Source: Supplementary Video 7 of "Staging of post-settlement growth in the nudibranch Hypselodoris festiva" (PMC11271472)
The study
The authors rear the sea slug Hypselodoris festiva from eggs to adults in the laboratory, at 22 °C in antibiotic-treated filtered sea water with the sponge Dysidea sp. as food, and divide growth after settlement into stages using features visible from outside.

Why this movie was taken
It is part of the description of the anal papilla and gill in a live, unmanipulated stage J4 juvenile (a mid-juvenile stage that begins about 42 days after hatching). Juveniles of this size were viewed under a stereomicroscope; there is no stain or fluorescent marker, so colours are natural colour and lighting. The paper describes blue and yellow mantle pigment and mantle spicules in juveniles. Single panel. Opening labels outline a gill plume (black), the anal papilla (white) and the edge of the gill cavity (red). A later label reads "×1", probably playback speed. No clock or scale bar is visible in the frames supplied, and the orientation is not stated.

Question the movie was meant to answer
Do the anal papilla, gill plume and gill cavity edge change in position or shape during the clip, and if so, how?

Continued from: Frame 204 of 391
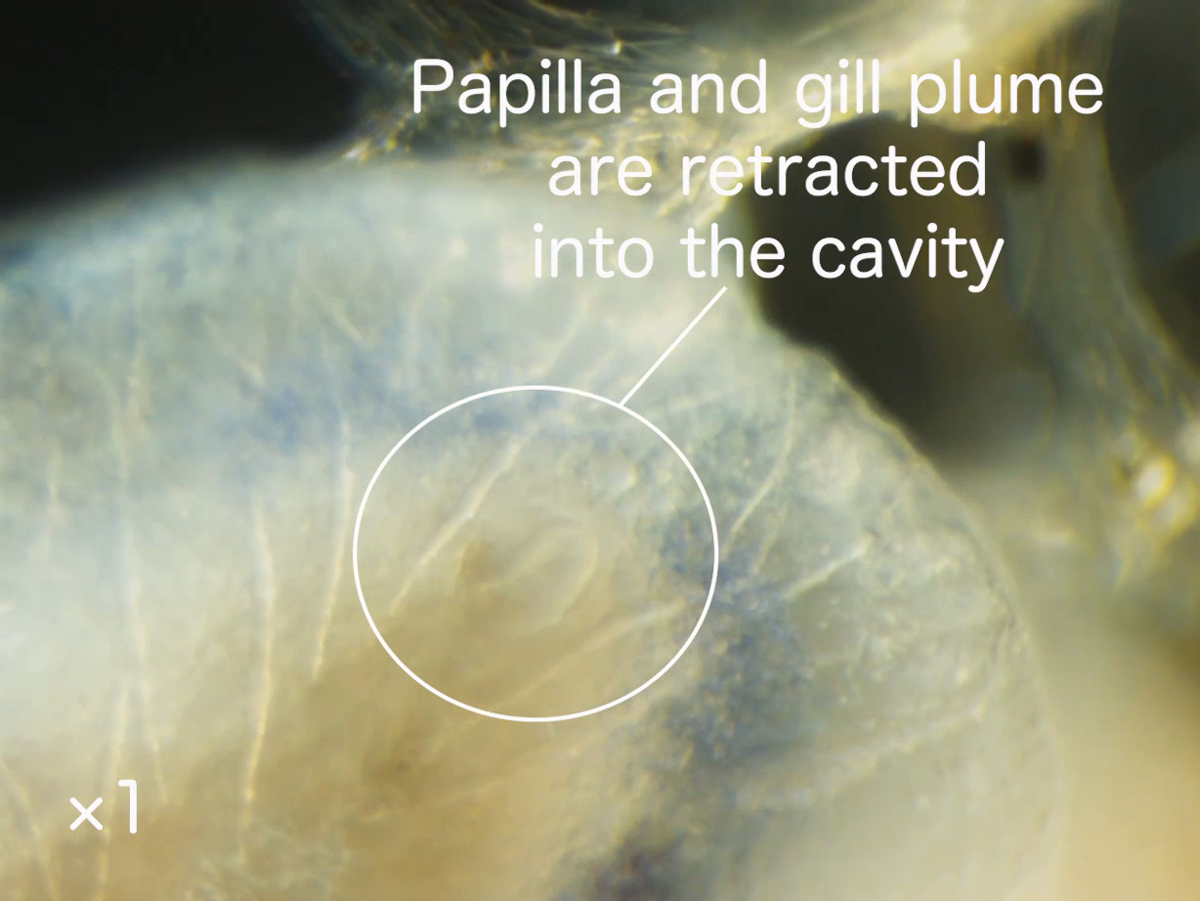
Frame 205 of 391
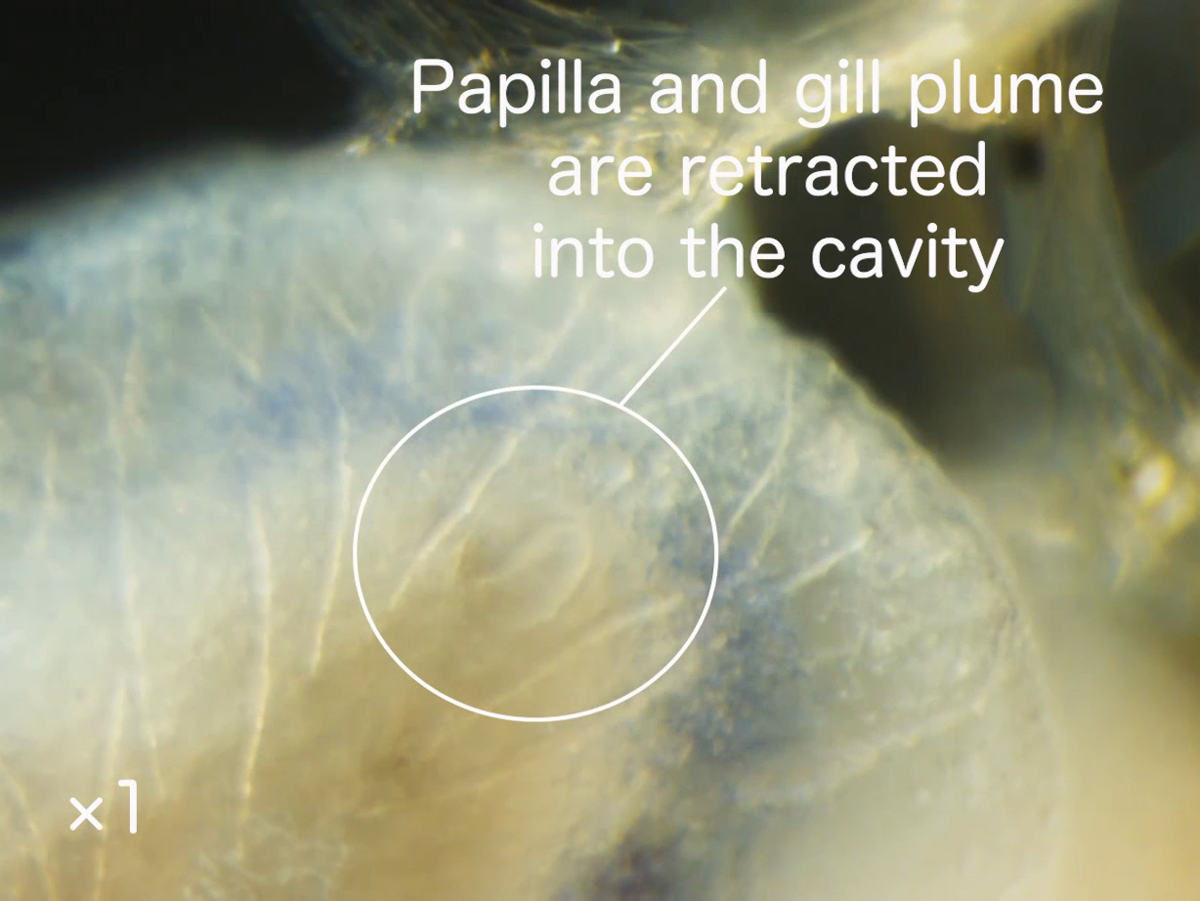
The juvenile's rear mantle starts a new outward move. Far pigment, the oblique spicule and rear pigment shift together by almost the same small step, and the margin beside the fibrous material moves somewhat farther, so the region is being carried and slightly stretched as one sheet. The fibrous material barely moves. The step is small enough to be ordinary continuous motion, so no footage need be missing. In the earlier cycles this kind of outward start accompanied shortening of the papilla.

In the circled site the papilla still reaches well out from the oblique spicule, and its loop is only slightly more compact, with the brown recess still open beside it. One frame is too little to say that its muscle has begun to shorten it.

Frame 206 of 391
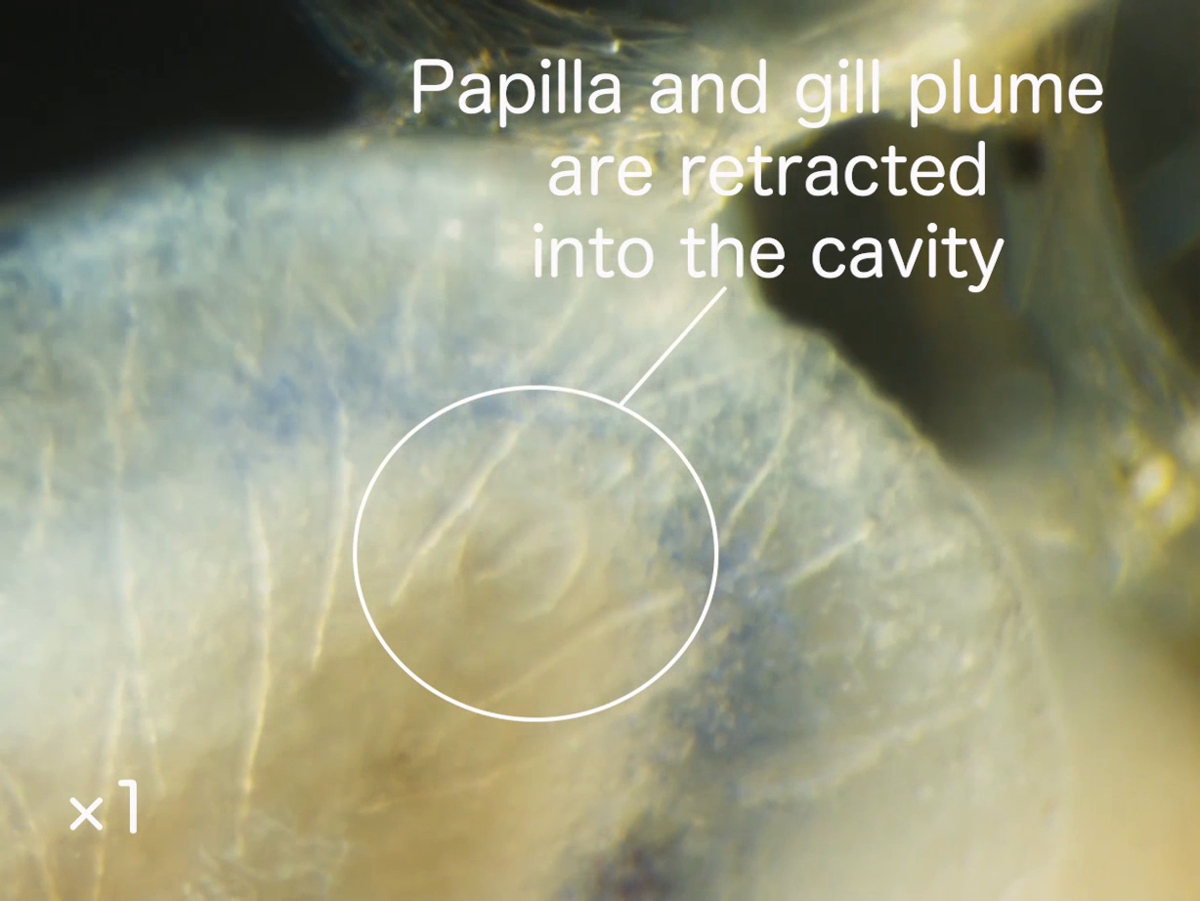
The juvenile's mantle keeps moving outward at about the same pace, which supports continuous movement rather than missing footage. The far margin, far pigment, oblique spicule and rear pigment all shift the same way, with the margin going farther than the tissue inside it. A body wall being filled or rolled as it is carried outward would do this, and the slightly crisper far pigment favours some tilt.

In the circled site, the recess beside the papilla narrows from a brown spot to a thin crease, and the papilla's loop sits a little closer to the oblique spicule. That is the order of changes seen when the papilla shortened before, so another withdrawal is probably starting, although two frames cannot separate it from tilt. No plume lobe is visible.

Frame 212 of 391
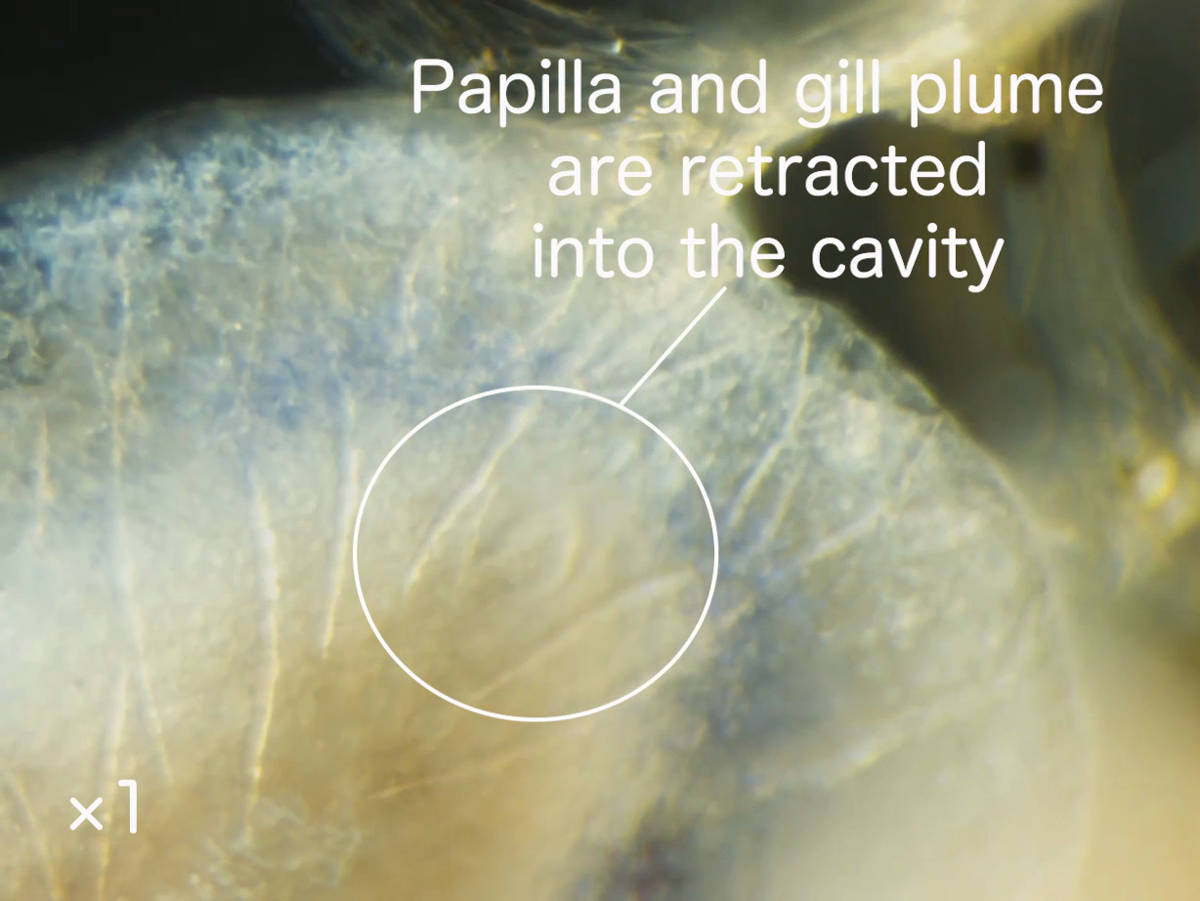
The juvenile shortens its papilla for a third time as the mantle continues outward. The free end draws back toward the oblique spicule and the loop becomes smaller and rounder, while the brown recess beside it closes to a thin line. The base also shifts toward the spicule, by roughly half as much as the free end, so some of the change is an organ lagging behind a moving or tilting surface, and the rest is probably contraction. Retractor muscle pulling the organ into the cavity would fit, and this is the third time that shortening has gone with an outward move of the mantle.

The mantle's outward movement slows toward the end. Far pigment, spicules and rear pigment all travel outward, and the edge beside the fibrous material goes farthest, so that side of the body wall is being stretched or rolled as well as carried. Granules along the far margin sharpen as it rises. Haemolymph displaced by the contraction could be filling it, though fluid movement is not visible.

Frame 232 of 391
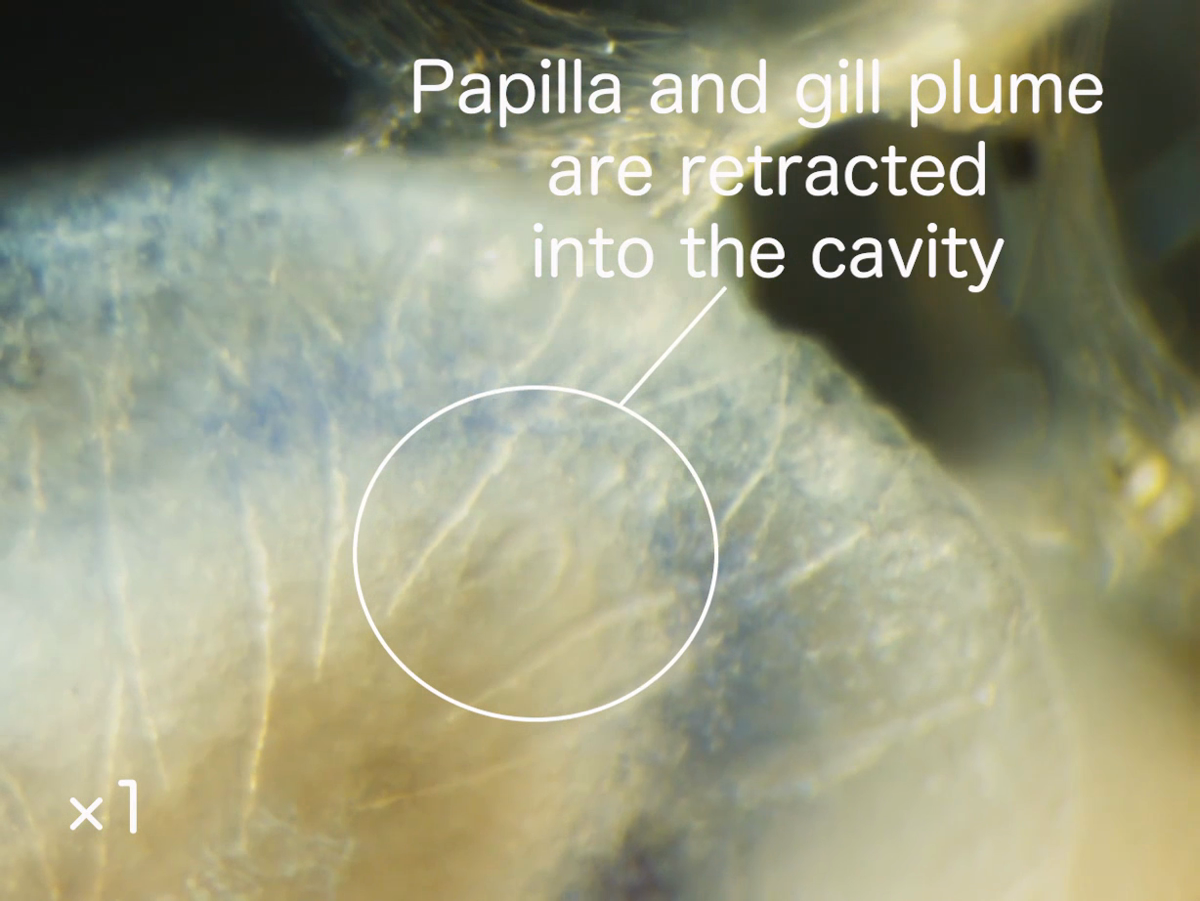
The juvenile's rear mantle finishes its outward move and then draws in from the fibrous material, slowly at first and clearly faster late in the interval. Spicules, far pigment and rear pigment travel inward by similar amounts, and the edge beside the fibrous material goes farthest, so the region is mostly carried as a sheet with some shortening or rolling at its edge. Body-wall muscle, a slight turn or loss of local fluid pressure could each contribute. As the far margin softens, nearby fibres sharpen, so focus changes a little too.

In the circled site, the papilla stays short. Its loop is small and round and moves with the oblique spicule, and the recess beside it remains nearly closed. In the two earlier cycles, the papilla lengthened again as the mantle drew in. So far there is almost none of that, which suggests that the retractor muscle is now holding it more firmly or that less haemolymph is being pushed into it.

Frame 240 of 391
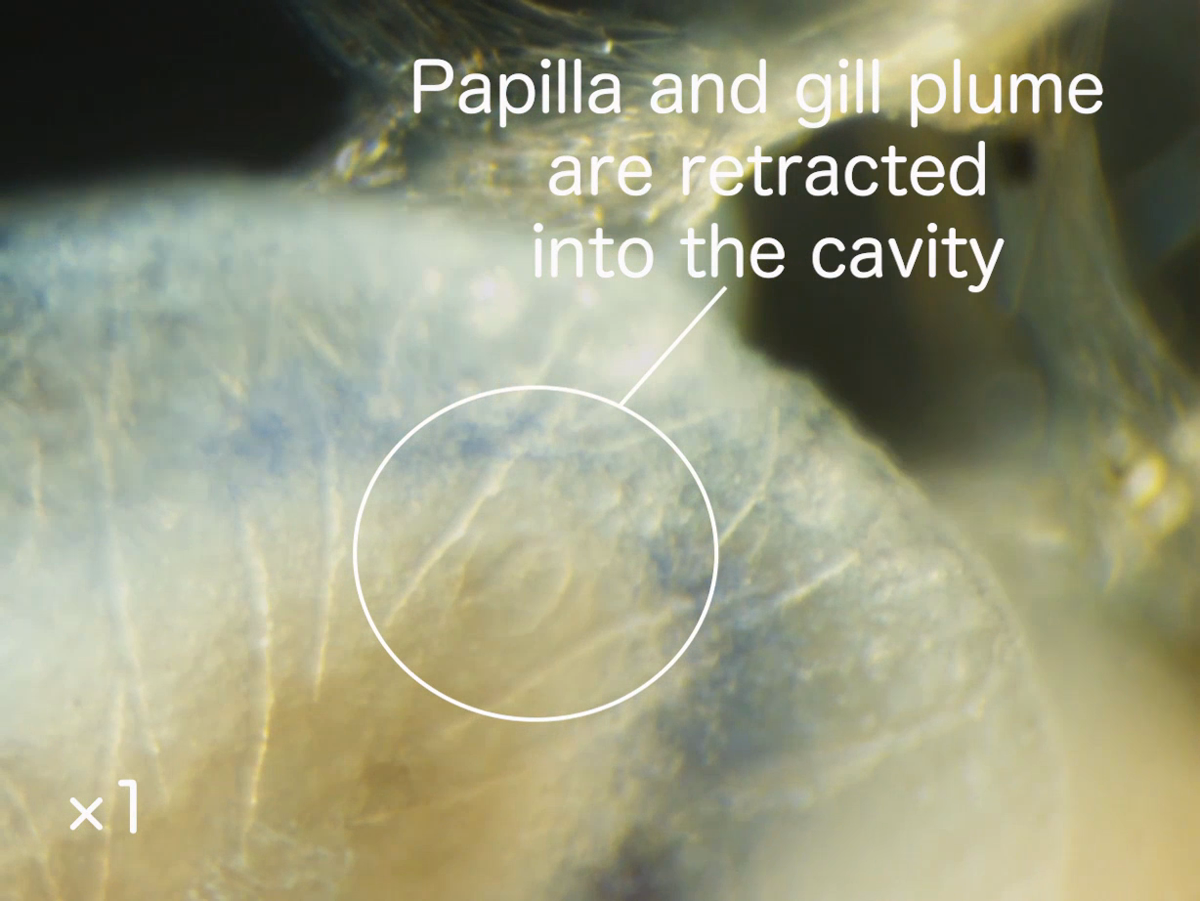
The juvenile's mantle keeps drawing in, with most of the movement early in the interval and slower creep afterward. Spicules, far pigment and rear pigment move together, the edge beside the fibrous material moves farthest, and the retreat uncovers more of a fibrous clump that stays in place, so the movement of the edge is real and not a focus effect.

In the circled site, the papilla is carried inward with the oblique spicule and its free end eases slightly away from it, a small fraction of the lengthening seen in earlier cycles. Its loop stays short and oval, and its nested edges become clearer. The outer edge may be the cavity rim, with the papilla just inside it. The mantle is now drawn in about as far as it was during the earlier re-extensions, but the papilla has hardly lengthened. Withdrawal therefore probably depends on the organ's own muscle as well as on body-wall posture.

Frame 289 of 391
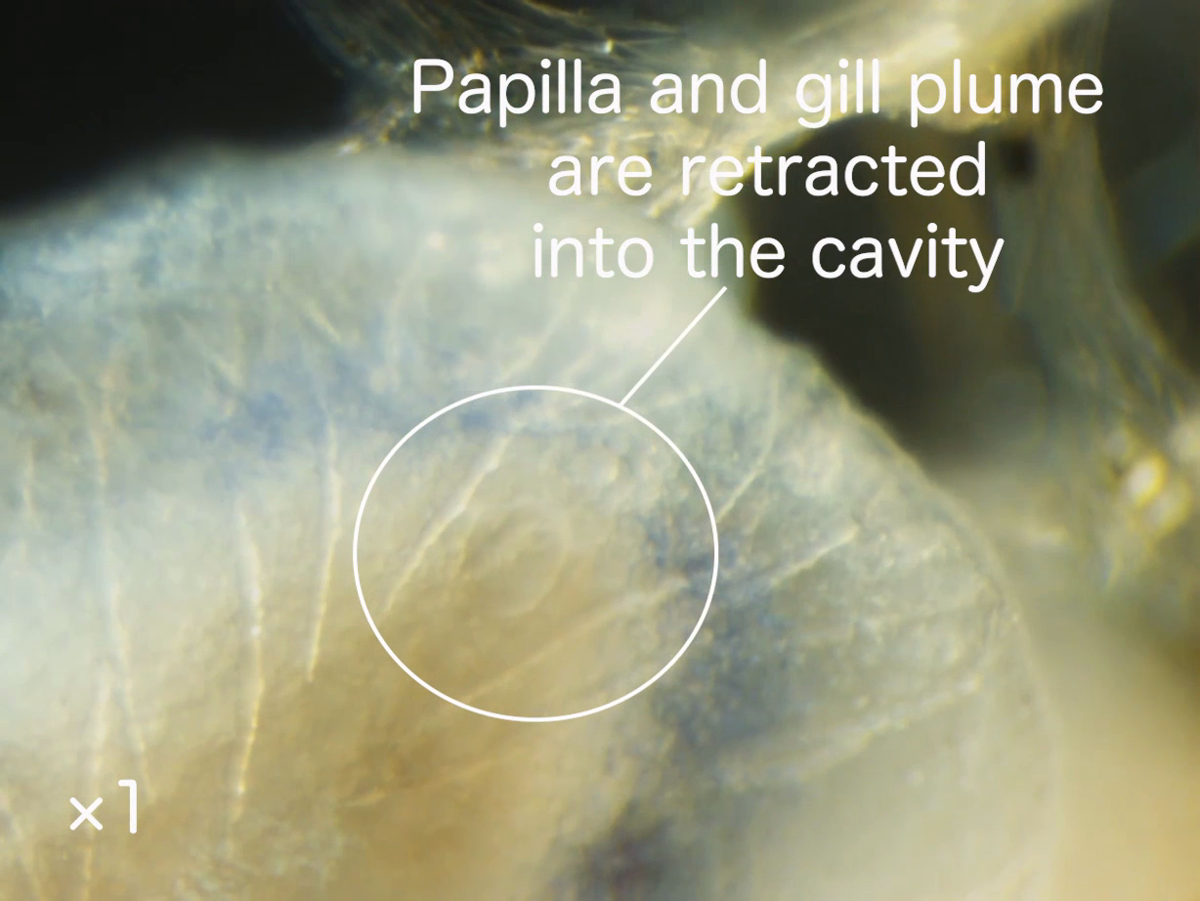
The juvenile ends its inward draw and swells back out in the last third of the interval, while its papilla stays short throughout. The far edge first keeps sinking, most on the side away from the rear. Then margin, spicules and pigment move outward together, with the edge beside the fibrous material going farthest and covering the clump again. Relaxing body wall, haemolymph moving into this side, or a slight roll could each produce this.

In the circled site, the finger shape does not return even though the mantle draws in farther than at any earlier inward phase. A clear oval ring forms around the short papilla, probably the edge of the gill cavity with the papilla's rounded end just inside it, and the brown recess is reduced to a narrow shadow beside the spicule. The papilla eases out a little as the mantle sinks, then draws back slightly as it swells. This fits an organ now largely within its cavity, with only small changes in length still following body-wall movement.

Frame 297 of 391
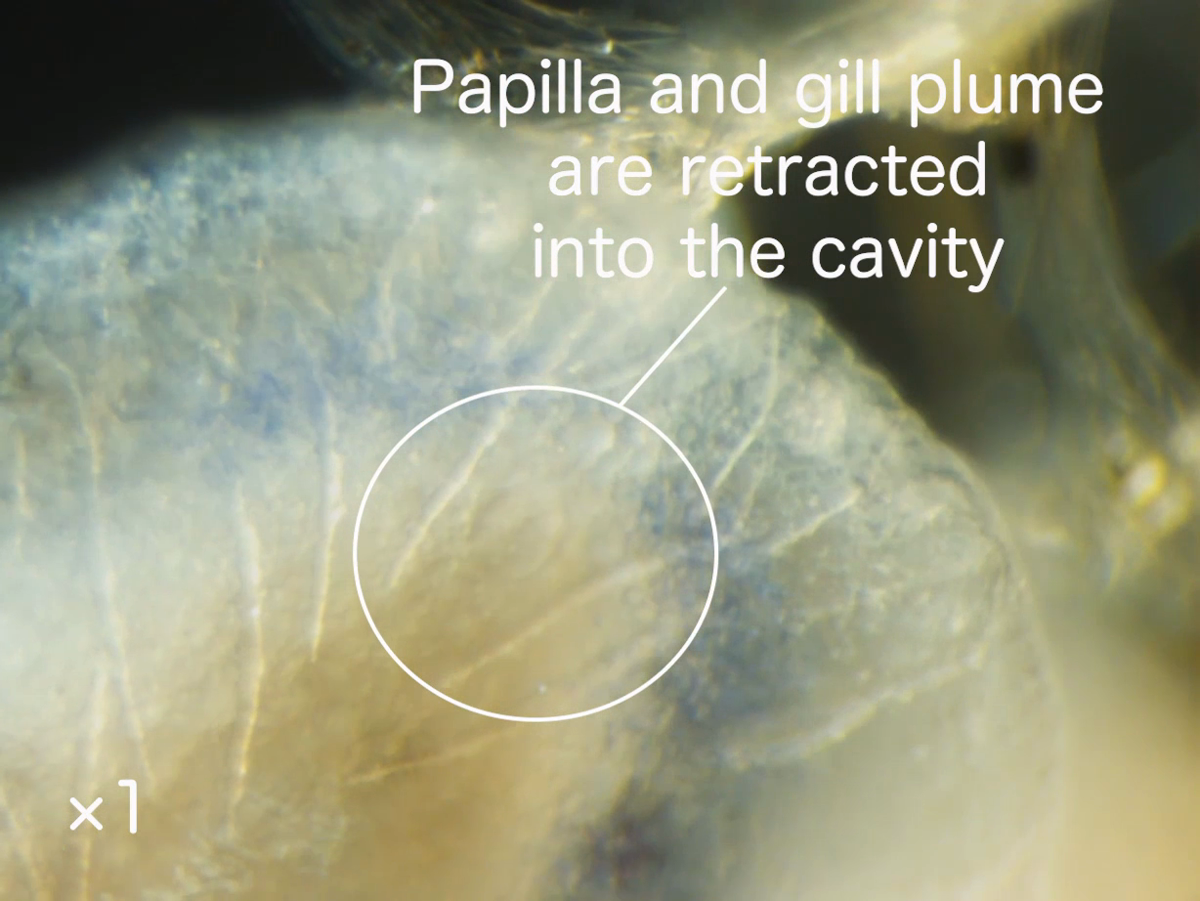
The juvenile keeps moving its rear mantle outward, and the ring in the circled site becomes smaller. The far pigment, spicules, rear pigment and rearmost dark patch all travel toward the stationary fibrous material, and the edge beside that material moves nearly twice as far. The region is therefore carried outward while its edge stretches or rolls. Haemolymph filling that side would fit, though a gentle turn could add to it. The spicules travel without obvious bending, as expected of stiff rods in soft tissue.

The ring that probably marks the cavity edge shrinks and rounds, and the papilla's end comes nearer to the oblique spicule. Tightening of muscle around the rim over a withdrawn papilla would do this. The folds also lose contrast as the surface spicules sharpen, so focus contributes to the fading, but loss of sharpness alone would not make the ring smaller. As in the earlier cycles, an outward move of the mantle goes with further withdrawal.

